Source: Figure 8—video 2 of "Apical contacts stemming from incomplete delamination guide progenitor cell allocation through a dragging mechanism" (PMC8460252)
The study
The authors film and mechanically or genetically disturb living zebrafish embryos during epiboly to learn how dorsal forerunner cells (DFCs), the 20–30 progenitors of the laterality organ (Kupffer's vesicle), move and stay organised. DFCs arise from the surface epithelium (enveloping layer, EVL). 'Apical attachments' are small actin-rich points where a DFC contacts the EVL or the yolk syncytial layer.

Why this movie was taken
In some embryos DFCs are first found in more than one cluster; this embryo has a small cluster near a larger main one. No treatment is mentioned. Tg(sox17::utrn-GFP) embryo; the single grey-scale channel is a fluorescent F-actin reporter, described as expressed only in DFCs. Each frame is a confocal z-stack maximum projection, dorsal view, animal pole up, starting at 70% epiboly. One panel; printed clock 0 to 51 min; frame interval not stated. Scale bar 20 µm. In the first frame, red arrows label the two clusters and blue arrowheads label apical attachments.

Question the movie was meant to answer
How do DFCs in the two clusters behave over time, and what happens to their apical attachments?

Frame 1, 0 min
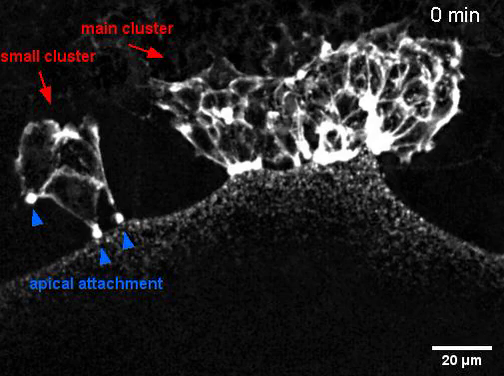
Dorsal forerunner cells (DFCs) lie between the surface epithelium (EVL) and the yolk syncytial layer (YSL), and during epiboly they travel vegetally ahead of the deep cells. In other work, they arise when EVL cells constrict their apices and move inward, keeping small remnants of apical membrane with tight junctions and actin. Those remnants could act as tethers through which the vegetally moving EVL and YSL tow the DFCs. The movie asks whether a detached group follows the same path, whether it joins the main cluster, and what becomes of its attachments.

At 70% epiboly the utrophin reporter outlines cortical F-actin in two separate groups, some 20–35 µm apart. The small cluster, about three cells, holds three discrete actin-rich attachments. Two sit at the speckled margin, with cell edges drawn out toward them as if under tension; the third lies farther from it. In the main cluster, many tightly packed cells converge on broad actin plaques along their vegetal edge, probably attachments that have already merged. The speckled zone, probably YSL, peaks toward the animal pole beneath these plaques, so the attached cells may be locally holding back the margin, though one frame cannot show force. Short protrusions fringe the cluster's free edges.

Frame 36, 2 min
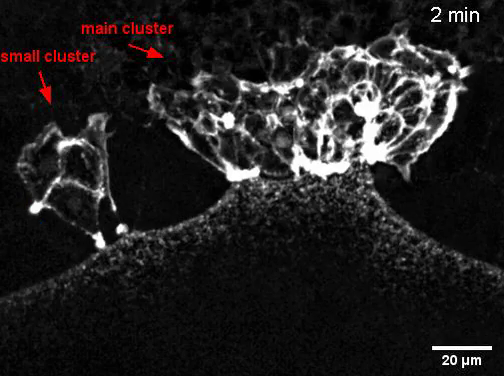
Both clusters are being carried vegetally with the advancing margin, and the attachments lead. In the small cluster, all three attachments shift about 3–4 µm vegetally, keeping pace or nearly so with the nearby margin, while the cells' animal-side edges barely advance and one even reaches backward with a ruffled tip. The cells therefore lengthen, as expected if they are towed from their attachments rather than crawling as a unit, though two frames cannot exclude active stretching. The gap between the attachment nearest the main cluster and its slender process widens from about 5 to 6 µm; a faint actin strand spans it at 0 min and is weaker now, suggesting that this link is being stretched thin.

In the main cluster the plaques advance less than the lateral margin, which fits the idea that this large attached group locally resists epiboly. Separate actin spots beside the central plaque now look continuous with it, perhaps neighbouring attachments coalescing, although saturation could hide a gap. Cells beside the plaque farthest from the small cluster still converge on it, and one edge cell has lengthened a vegetal protrusion. The clusters remain separate.

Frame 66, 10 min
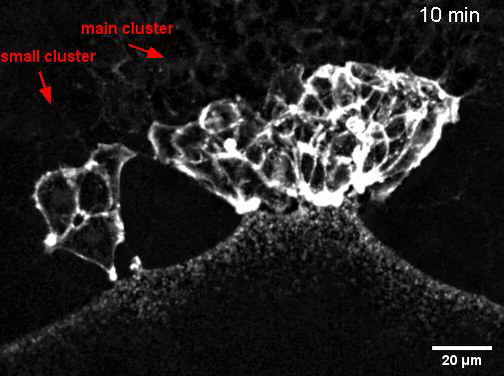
One cell of the small cluster loses its apical attachment, yet the cluster keeps moving. The faint strand still joins cell and attachment at 5 min; by 7 min (labelled "detach") it is gone and the slender process has drawn up against its neighbours, while the actin-rich remnant stays at the margin and rides vegetally, becoming smaller and irregular. The remnant is therefore probably still anchored to EVL or YSL while its link to the cell has failed, perhaps under tension. The detached cell still advances, probably carried by adhesion to neighbours whose two attachments persist.

All three spots travel about 11–12 µm in 8 min. The animal-side edges now nearly keep pace, so the earlier lag was temporary. The freed cell extends a broad protrusion toward the main cluster, and a faint strand now seems to bridge the narrowed gap; projection cannot prove contact.

In the main cluster, the plaque farthest from the small cluster moves closer to the central one, which compacts, suggesting attachments are being gathered together. Plaques advance about 10 µm, less than the 12–13 µm of the lateral margin, still consistent with local resistance. The edge cell's pointed vegetal protrusion gives way to a broader, actin-poor lobe.

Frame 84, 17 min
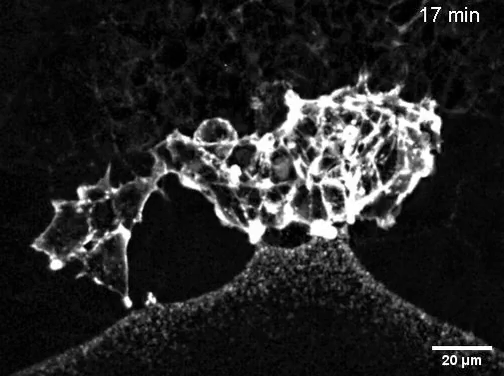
The detached cell reconnects the small cluster to the main one. Its earlier reach did not yield a lasting contact: by 12 min its tip is blunt and the strand is lost. A fine protrusion with a bright tip then probes the gap at 12 and 15 min, and by 17 min an actin-rich bridge joins the cell to the main cluster's nearest edge cell, whose tip is also drawn out. Losing its tether may have left this cell freer to explore, although it already protruded this way before detaching. Cadherin-type adhesion may now secure the link, although projection cannot prove membrane contact.

The small cluster's two attachments persist and still lead it vegetally by 8–9 µm. The abandoned remnant outruns them, travelling about 11 µm, which supports continued anchorage to EVL or YSL and suggests that the loaded attachments are held back by their cells.

The main cluster's plaques draw closer together and the central one narrows, consistent with continued gathering. They advance about 8–11 µm against 13–14 µm for the lateral margin, the plaque nearest the small cluster lagging most, so local resistance continues. Between it and the central plaque, the margin bows vegetally away from the cells while remaining peaked at each plaque, strengthening the case for tension at discrete attachments.

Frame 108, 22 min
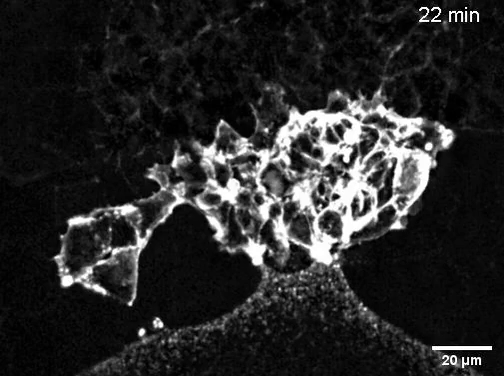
A second cell of the small cluster loses its apical attachment, leaving one of the original three. By 20 min (labelled "detach") its actin-rich tip has separated from its remnant. In that step the remnant moves about 6 µm, more than twice the step before, as if released from a load; it rides about 10 µm vegetally over the interval, alongside the first one, while the cell's tip barely advances. That contrast suggests the attachment had been drawing the tip along, and that the link failed while anchorage to EVL or YSL held. The bridge to the slower main cluster may have raised the load on this link, though that is a guess.

The actin-rich bridge persists and thickens, and the small cluster's outer edge draws about 9 µm toward the main cluster, its cells rounding up into a tighter group. Contact, probably through cadherin-type adhesion, now seems to integrate and help carry the detached cells.

The main cluster's near and central plaques keep nearly unchanged spacing and advance about 8 µm, slightly less than the lateral margin. The third plaque, on the flank far from the small cluster, falls behind them and keeps only a narrow tongue of YSL beneath it. The YSL peak narrows, consistent with continued local resistance.

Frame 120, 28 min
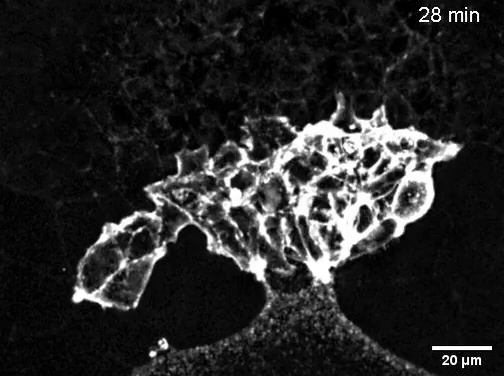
The small cluster is being pulled into the main one. Its outer edge draws about 6 µm inward while the linking cell, stretched thin before, becomes shorter and broader. The notch between the clusters also fills vegetally, as expected if contact is spreading along cell sides, probably by cadherin adhesion plus actomyosin contraction, though projection cannot exclude simple overlap.

The last attachment persists and moves about 5 µm vegetally and 4–5 µm toward the main cluster. The two abandoned remnants go about 7 µm vegetally, and the nearest detached tip only about 1 µm. Remnants thus still follow the EVL or YSL, whereas the tethered cell is probably also restrained by its neighbours.

In the main cluster, cells behind the near and central plaques become longer and align toward them, suggesting that tension is transmitted into the tissue. The YSL neck lengthens and narrows as these plaques advance 4–6 µm and the lateral margin about 7–9 µm, still consistent with local resistance. The far plaque loses its tongue of YSL and now sits on the cluster's flank, its base continuous with the central plaque. Three margin sites have thus become two, while the spacing of those two is unchanged.

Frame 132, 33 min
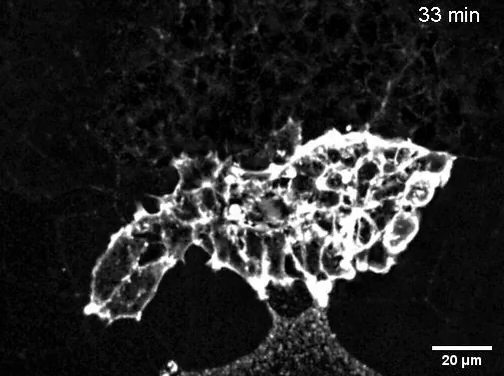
The two clusters now behave as one continuous tissue. The link between them broadens from about 13 to 17 µm and the notch on its animal side smooths out, as expected if contact keeps spreading, probably through cadherin adhesion. The vegetal notch advances 6–7 µm, little more than the tissue around it, so it adds little evidence of closing.

The last attachment persists, moving about 5 µm vegetally and 4 µm toward the main cluster. The cell-free remnants also shift 3–4 µm that way while travelling 7 µm vegetally. The attachment's inward drift may therefore reflect converging EVL or YSL, so the earlier idea that the main cluster pulls the small one in is less secure.

The main cluster's plaques advance about 6–7 µm, still less than the 8–10 µm of the lateral margin, and the YSL neck narrows from about 26 to 21 µm. Cells behind the plaques form a row elongated along the path of travel, consistent with towing. The animal edge loses its tall protrusions, leaving a smoother actin-rich border. On the far flank, a large cell that had rounded up behind a strong actin cortex becomes two similar cells by 30 min, probably by division; DFCs are known to proliferate during epiboly (PMC6716676).

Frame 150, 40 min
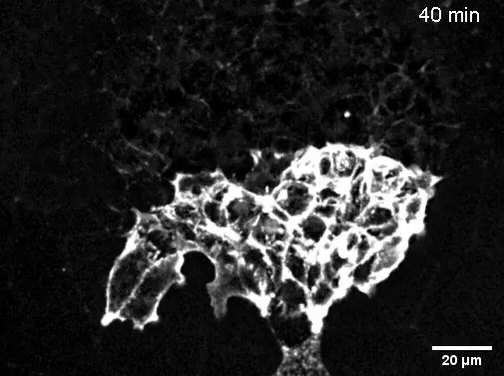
The merged DFCs are compacting into a wedge whose hold on the YSL now rests mainly on one plaque. The leading plaque keeps direct contact and travels about 9 µm vegetally. The plaque nearer the small cluster goes only 5–6 µm as the YSL edge draws away; by 40 min about 9 µm separates them, spanned by a faint thread of actin. This resembles the thin strand seen before the small cluster's first detachment, so this anchor may be failing. The two plaques are about 18 µm apart. A cell wedges between them, leaving the space next to the YSL open. Rounded cells along the far flank flatten into a smooth oblique border running to the leading plaque. Traction at the attachments plus cortical actomyosin tension and cell adhesion could produce this shape. The YSL neck narrows to about 15 µm, consistent with sustained pull, but the lateral margin has left view, so resistance can no longer be judged.

The small cluster's last attachment persists, moving about 5 µm inward but only 3–4 µm vegetally. With the remnants also out of view, convergence of EVL or YSL cannot be separated from pulling by neighbours.

Unattached cells still probe: one beside this attachment extends a vegetal protrusion and largely withdraws it, while another near the junction spreads a broad, actin-poor lobe.

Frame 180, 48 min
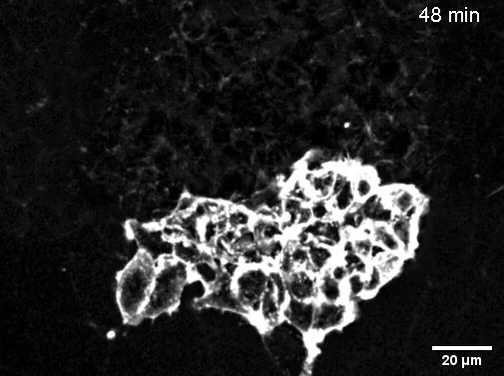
The small cluster loses its last apical attachment but stays within the merged DFC tissue. The link holds at 43 min and has failed by 45 min (labelled "detach"). The remnant continues about 5 µm vegetally over the interval, probably still anchored to EVL or YSL, while the cell's tip advances only about 1 µm but draws some 7 µm inward as the cell shortens and rounds. That recoil suggests the link was under tension. The attachment's inward drift stops once it is free, so neighbours had probably been pulling on it; this revives the earlier pulling idea, though convergence may also have contributed.

The two outer cells now depend on adhesion to neighbours. The broad lobe swings from vegetal toward them, and the notch shrinks to a small gap, as if contacts are zipping closed.

The main cluster's two plaques persist, about 18–20 µm apart, so gathering has paused. The leading one is drawn into a narrow actin-rich strand as the YSL recedes, consistent with a tether under continued load, while broad cells pack behind it. The trailing one remains joined to the departing YSL by no more than a faint thread, so the leading plaque probably carries most of the load.

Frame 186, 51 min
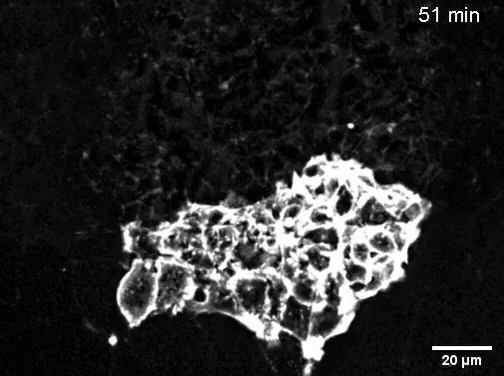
The small cluster is now sealed more fully into the main one. The broad lobe reaches the inner of the two outer cells, so the notch that opened vegetally becomes an enclosed hole about 4 µm wide with an actin-containing bridge beneath it. Contact is probably zipping closed through cadherin adhesion, although overlap in projection remains possible.

The outer cells barely advance, whereas the last remnant moves about 2 µm vegetally, probably still anchored to EVL or YSL. The main cluster's leading plaque advances 1–2 µm and keeps its strand toward the YSL. The trailing plaque broadens vegetally toward it, with its thread now barely visible. Cells behind the leading plaque taper onto it, and the free vegetal border forms a smooth arc from the outer cells to the plaques, as expected for a cohesive tissue under tension between few anchors.

Over the movie, the small cluster lost all three attachments one by one, yet its cells joined rather than strayed, suggesting that adhesion to still-attached neighbours can retain DFCs after their own tethers fail.

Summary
DFCs move vegetally through actin-rich apical attachments, which probably tether them to the advancing EVL or YSL, while contacts between DFCs hold the group together. At 0 min a small cluster of about three cells had three attachments and lay apart from a main cluster with broad actin plaques. Both clusters moved vegetally, attachments leading. The first small-cluster attachment failed by 7 min, after its link had thinned to a faint strand. The freed cell extended and withdrew protrusions, then bridged to the main cluster by 17 min. A second attachment failed by 20 min. The bridge broadened, and by 33 min the clusters looked like one tissue. The last attachment failed between 43 and 45 min, and its cell shortened and rounded but stayed in the group. By 51 min the notch between the clusters had become a small enclosed hole. Meanwhile, the main cluster's three plaques became two by 28 min, and from about 40 min only the leading one kept broad contact with the YSL, which had narrowed into a neck, as expected under sustained tension.

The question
The movie clearly answers what happens in this embryo. The small cluster moves vegetally, links to the main cluster and merges with it, losing all three attachments one after another (by 7, 20 and 45 min). The main cluster keeps an anchor throughout, but its plaques also gather and let go: one moves onto the cluster's flank and another trails the YSL on a faint thread. Frames at 0, 10, 28, 40 and 51 min show the sequence. Joining began with two small-cluster attachments still present, so complete detachment is not required. The mechanism is answered only partly: detached cells stay with attached neighbours, consistent with adhesion, but projections prove neither contact nor force. In another movie of this study, an isolated DFC that detached left its straight vegetal course while an attached one kept to it, which fits a retaining role for neighbours here. One embryo cannot show how often clusters merge or whether detachment promotes it.

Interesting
1. *Remnants outlive, and outrun, their cells.* Actin-rich spots remained after detachment and moved vegetally; from 10 to 17 min the first remnant went about 11 µm while the two loaded attachments went 8–9 µm. DFC material was probably pinched off while anchorage held, and loaded attachments were probably held back. I am confident about the separation, less so about scission, since sox17 is also expressed in the YSL (PMC13344959). Membrane and ZO-1 markers with electron microscopy could test it.

2. *The YSL is drawn into a neck.* A peak over 50 µm wide at 0 min became about 15 µm by 40 min, suggesting that attached DFCs locally resist epiboly. Confidence is moderate, since the speckled zone's identity is inferred and EVL convergence could contribute. Cutting one plaque by laser and measuring recoil would test it.

3. *A freed cell makes the first link.* The cell that detached first probed repeatedly before bridging, so losing a tether may release protrusive activity. Confidence is low, with one case and protrusions toward the main cluster already present before detachment. Severing single attachments, with or without mosaic Rac or E-cadherin inhibition, would separate detachment, protrusion and adhesion.

